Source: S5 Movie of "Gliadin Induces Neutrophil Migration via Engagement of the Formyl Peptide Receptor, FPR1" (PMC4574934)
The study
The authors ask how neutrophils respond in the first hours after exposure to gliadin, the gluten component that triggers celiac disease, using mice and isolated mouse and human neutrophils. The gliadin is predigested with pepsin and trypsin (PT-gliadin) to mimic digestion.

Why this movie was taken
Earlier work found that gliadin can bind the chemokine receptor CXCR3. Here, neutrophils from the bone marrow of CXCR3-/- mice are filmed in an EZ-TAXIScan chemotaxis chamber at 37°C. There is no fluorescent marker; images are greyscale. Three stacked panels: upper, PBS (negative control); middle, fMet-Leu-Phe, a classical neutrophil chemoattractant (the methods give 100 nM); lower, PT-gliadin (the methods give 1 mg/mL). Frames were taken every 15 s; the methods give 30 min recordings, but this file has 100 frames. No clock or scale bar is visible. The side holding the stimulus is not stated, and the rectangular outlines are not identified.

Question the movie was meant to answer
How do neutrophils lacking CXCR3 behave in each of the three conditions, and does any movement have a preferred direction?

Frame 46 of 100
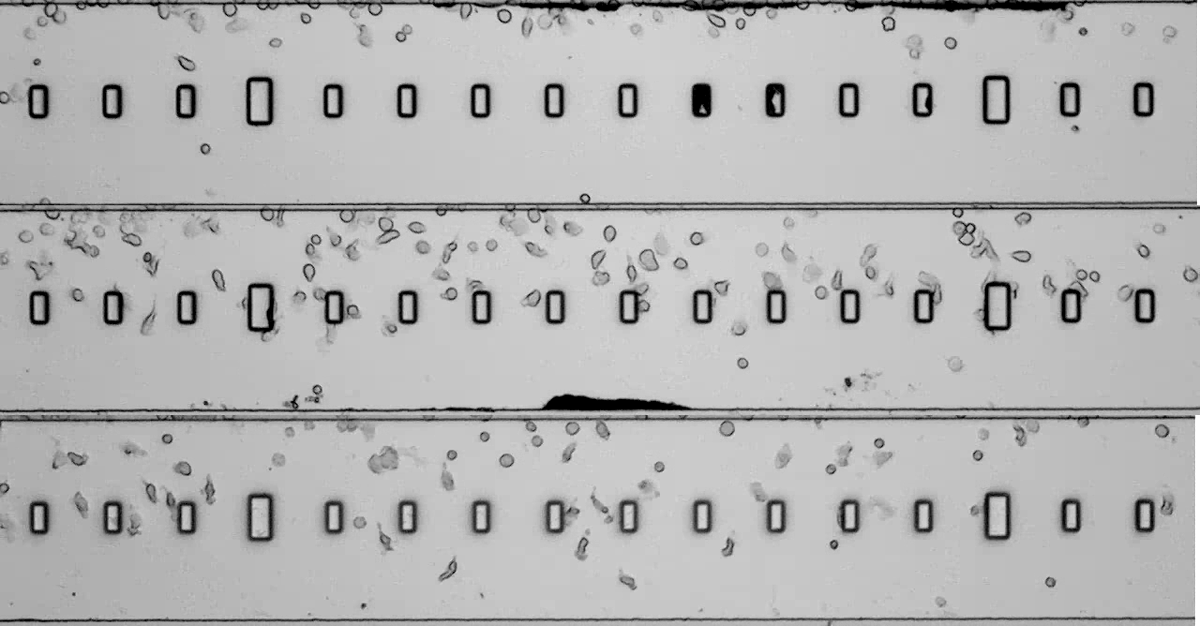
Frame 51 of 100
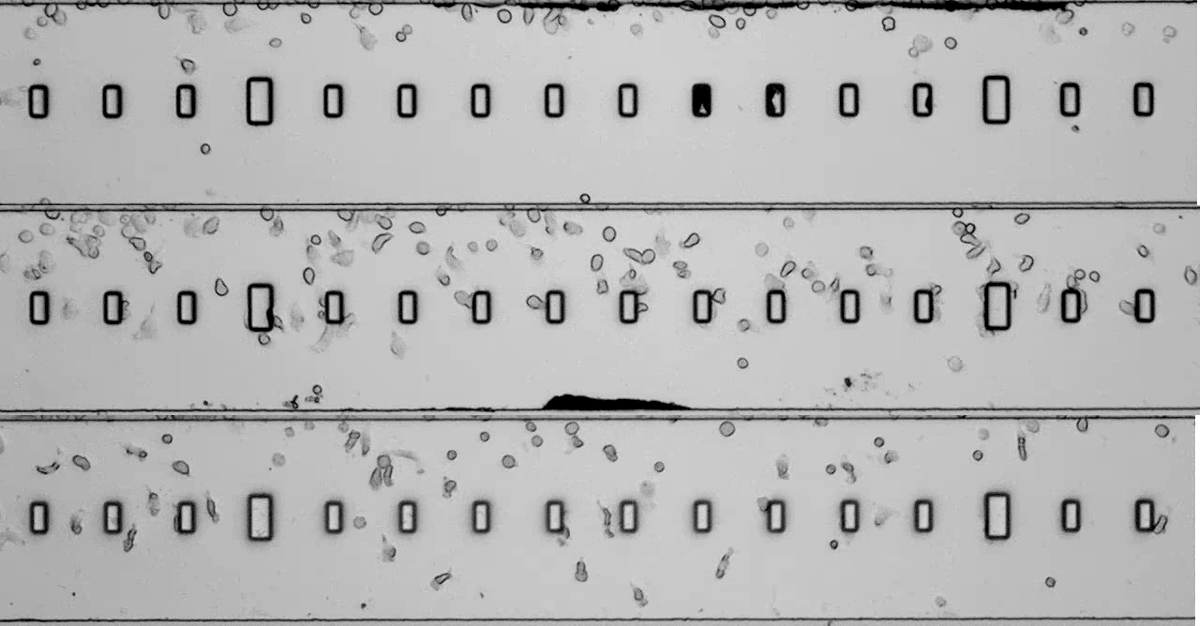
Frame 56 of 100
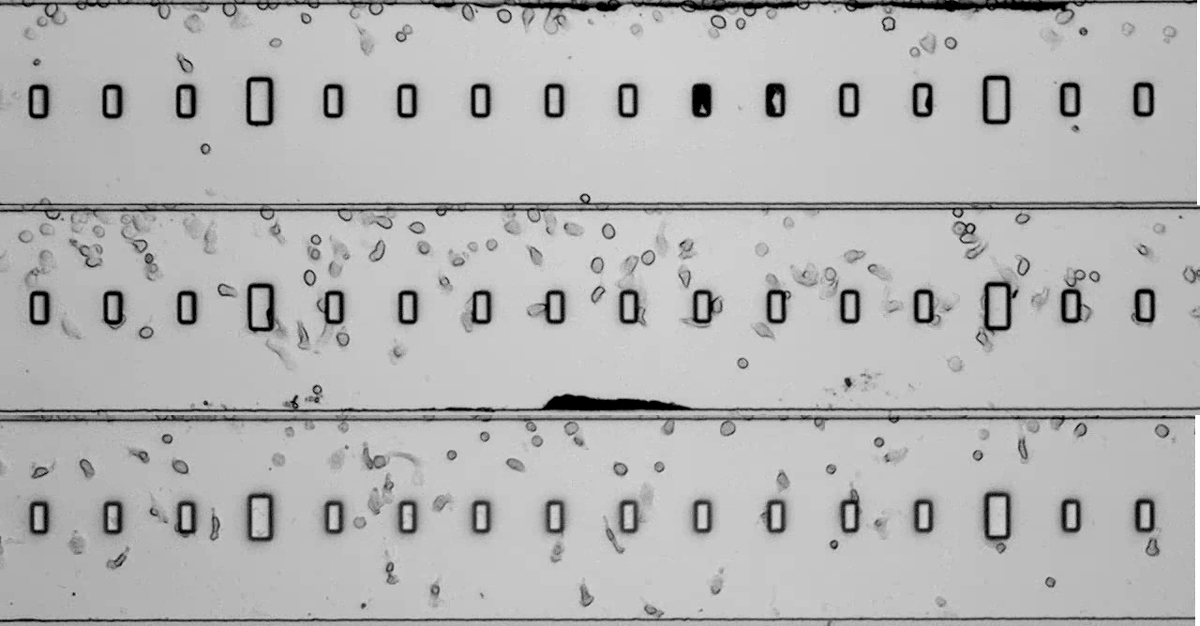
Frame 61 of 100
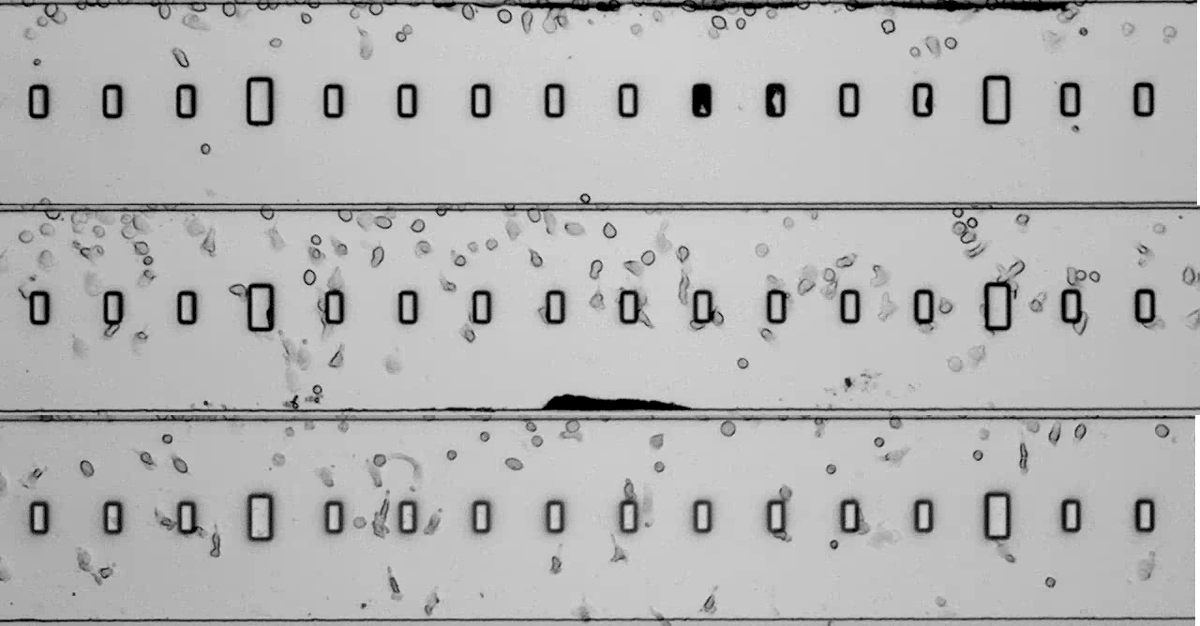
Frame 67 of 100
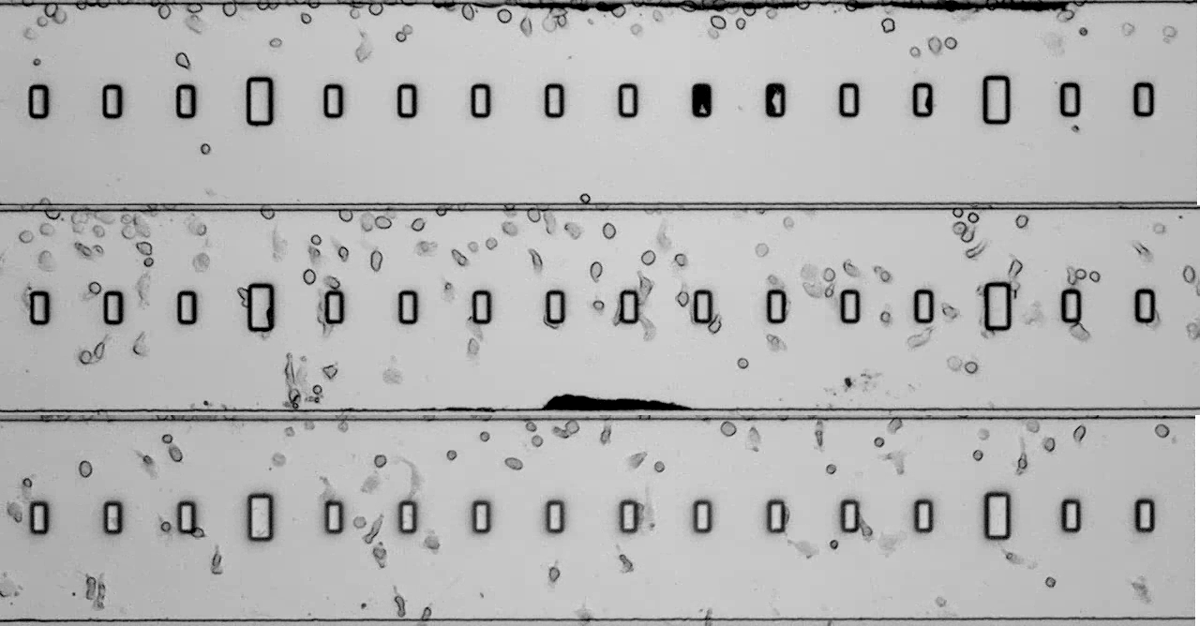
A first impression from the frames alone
A very long, curved, slowly resolving cell tail that starts at an inert round cell. Frames: a pale extension appears beside the cluster at the inert round cell (about 43-51). By 54-63 it is an arch several cell diameters long, with one end at or next to the round cell and a broader pale end curving inward. By 68-74 the broad end lies against a rectangle. The arch then pulls free of the round cell, straightens, and shortens to a stub by about 88-91. Neighbouring responders complete a shape cycle in one or a few minutes, but this structure lasts roughly 12 min. Known: neutrophil rears normally retract by myosin contraction and integrin release. Inference: the cell may have stuck to the inert cell, so that its front advanced while a membrane tether stretched. A rear-retraction failure, or membrane left on the substrate, could look the same. The curve suggests the front swept around a fixed anchor instead of heading straight inward. The notes treat only the late tail and do not link it to the inert cell.

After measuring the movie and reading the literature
A curved cell tail laid before it trailed
One neutrophil laid down a pale strand while crawling into a knot of cells, and minutes later that same strand filled in and crawled off from its far end, so the long curved 'tail' (one case) may be a cell that turned itself round or a piece of one.

The first reader saw a long curved tail that seemed to begin at an inert round cell in the gliadin panel. The arch is real, continuous and about four inert-cell diameters long. How it was made needs correcting, and this is one event.

What counts against my reading comes first. The test that would decide it, a nuclear and membrane label, does not exist here. A mass balance was tried and did not confirm that a body flowed into the strand. With a threshold, the distal arch darkens from 3,170 to 11,300 between frames 49 and 61. Without one, the strand goes from 6,140 to 10,130 by frame 57 and 14,200 by 61, while lone cells vary 1.5-1.6 fold merely by changing shape. No body-sized reserve is visible on the inert cell at frames 48-50.

What is seen is the order of events. Flat cell A spreads up and to the right of the inert cell. At frames 34-39 it crawls left to that cell, leaving a pale strand and a pad at its starting place. The strand was therefore laid in the opposite direction to the later movement, not pulled out of the inert cell. In the kymograph, a dark mass moves toward the inert cell before frame 42, and another appears in the strand at about 50 and reaches the pillar by about 68. The pad gives a bleb, then a lamella. Only later, at frames 66-91, is there a narrow tail that leaves the inert cell's side at about frame 75 and shortens.

By eye three motile cells enter the knot and two leave downward, so the arch is most simply the third cell, having reversed front and rear. Its final darkness is close to that of cell A alone. I put this at about even; a motile fragment is the main rival. Adhesion to the inert cell is not shown: that cell is not dragged toward the arch.

Long-lived tails are not limited to this genotype or to gliadin: in wild-type movie S3 an fMLP cell stays tethered for about 15 min and gliadin-panel cells hang from debris. The source text and figures opened discuss none of this.

Stuck tails are known in EZ-TAXIScan and filamin-null cells, and reversal and competing fronts in channels. This is a single, unproven example of a known kind.

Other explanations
1) Motile fragment: A's strand and pad became detached while A's nucleus-bearing body left with the downward pair. About 25%. For: no nucleus is seen; most of the signal is already in the strand at frame 49 and no hidden body is visible in the knot. Against: the three-in, two-out count and final darkness equal to a small whole cell.
2) First reader's version: rear stuck to the inert cell, tether stretched by an advancing front. About 12%. For: near end 2-3 px from the rim until frame 74; S3 cells hang from a clump. Against: the strand was laid earlier in the opposite direction. It fits only the later phase, frames 57-75.
3) Two cells end to end. About 10%. For: the distal bleb at 51-53 looks separate. Against: it grows from the pad present since frames 34-36.
4) Static mark or codec artefact. Under 3%: it moves, darkens and retracts.
Slow release from the substrate explains the late retraction under most of these.

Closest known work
Nearest: PMC8595366 (passages read): HL60 cells in straight channels reverse when the rear is optogenetically stimulated; the rear becomes a front while the old front persists; weakly polarised, slower cells reverse more. Same: rear becoming front with both ends active. Left as new: a primary mouse cell on an open surface, in a cell knot, without imposed stimulation, through a strand four cell diameters long, over minutes; one case, unproven.
PMC10150694 (passages read): HL60 fronts split by an obstacle compete until one, weakened by stretch, retracts. Differs: forked channels.
PMC9630475 (passages read): H. pylori-infected neutrophils elongate in EZ-TAXIScan from failed uropod retraction. Same assay and long tails; not reversal.
PMC3808352 (passages read): filamin-A-null mouse neutrophils over twice normal length.
PMC13419584 (passages read): motile anuclear neutrophil cytoplasts in lung; bears on rival 1.
PMC8230032, PMC4928115 (search only): flow-pulled tethers.

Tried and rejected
Mass balance: did not confirm transfer of a body; darkness rise depends on the threshold, and lone cells vary 1.5-1.6 fold. Cell-A follow at frames 23-38 merged with a neighbour (values to 25,000) and is unusable; only 14-22 kept. Long-thin-object survey: hits cluster on pillar rows and the known arch was not listed, so no prevalence. Length and darkness before frame 57 in a check: contaminated by inert rim and departing cells. The first follow script returned nothing. Pillar-drift check returned no values; the inert cell, steady at frames 1-38 and 62-100, served instead. Recoil at release: none; the inert cell's 8-12 px shift starts at frame 40 with cell contact and fits crowding. No movie scale, so no micrometres.

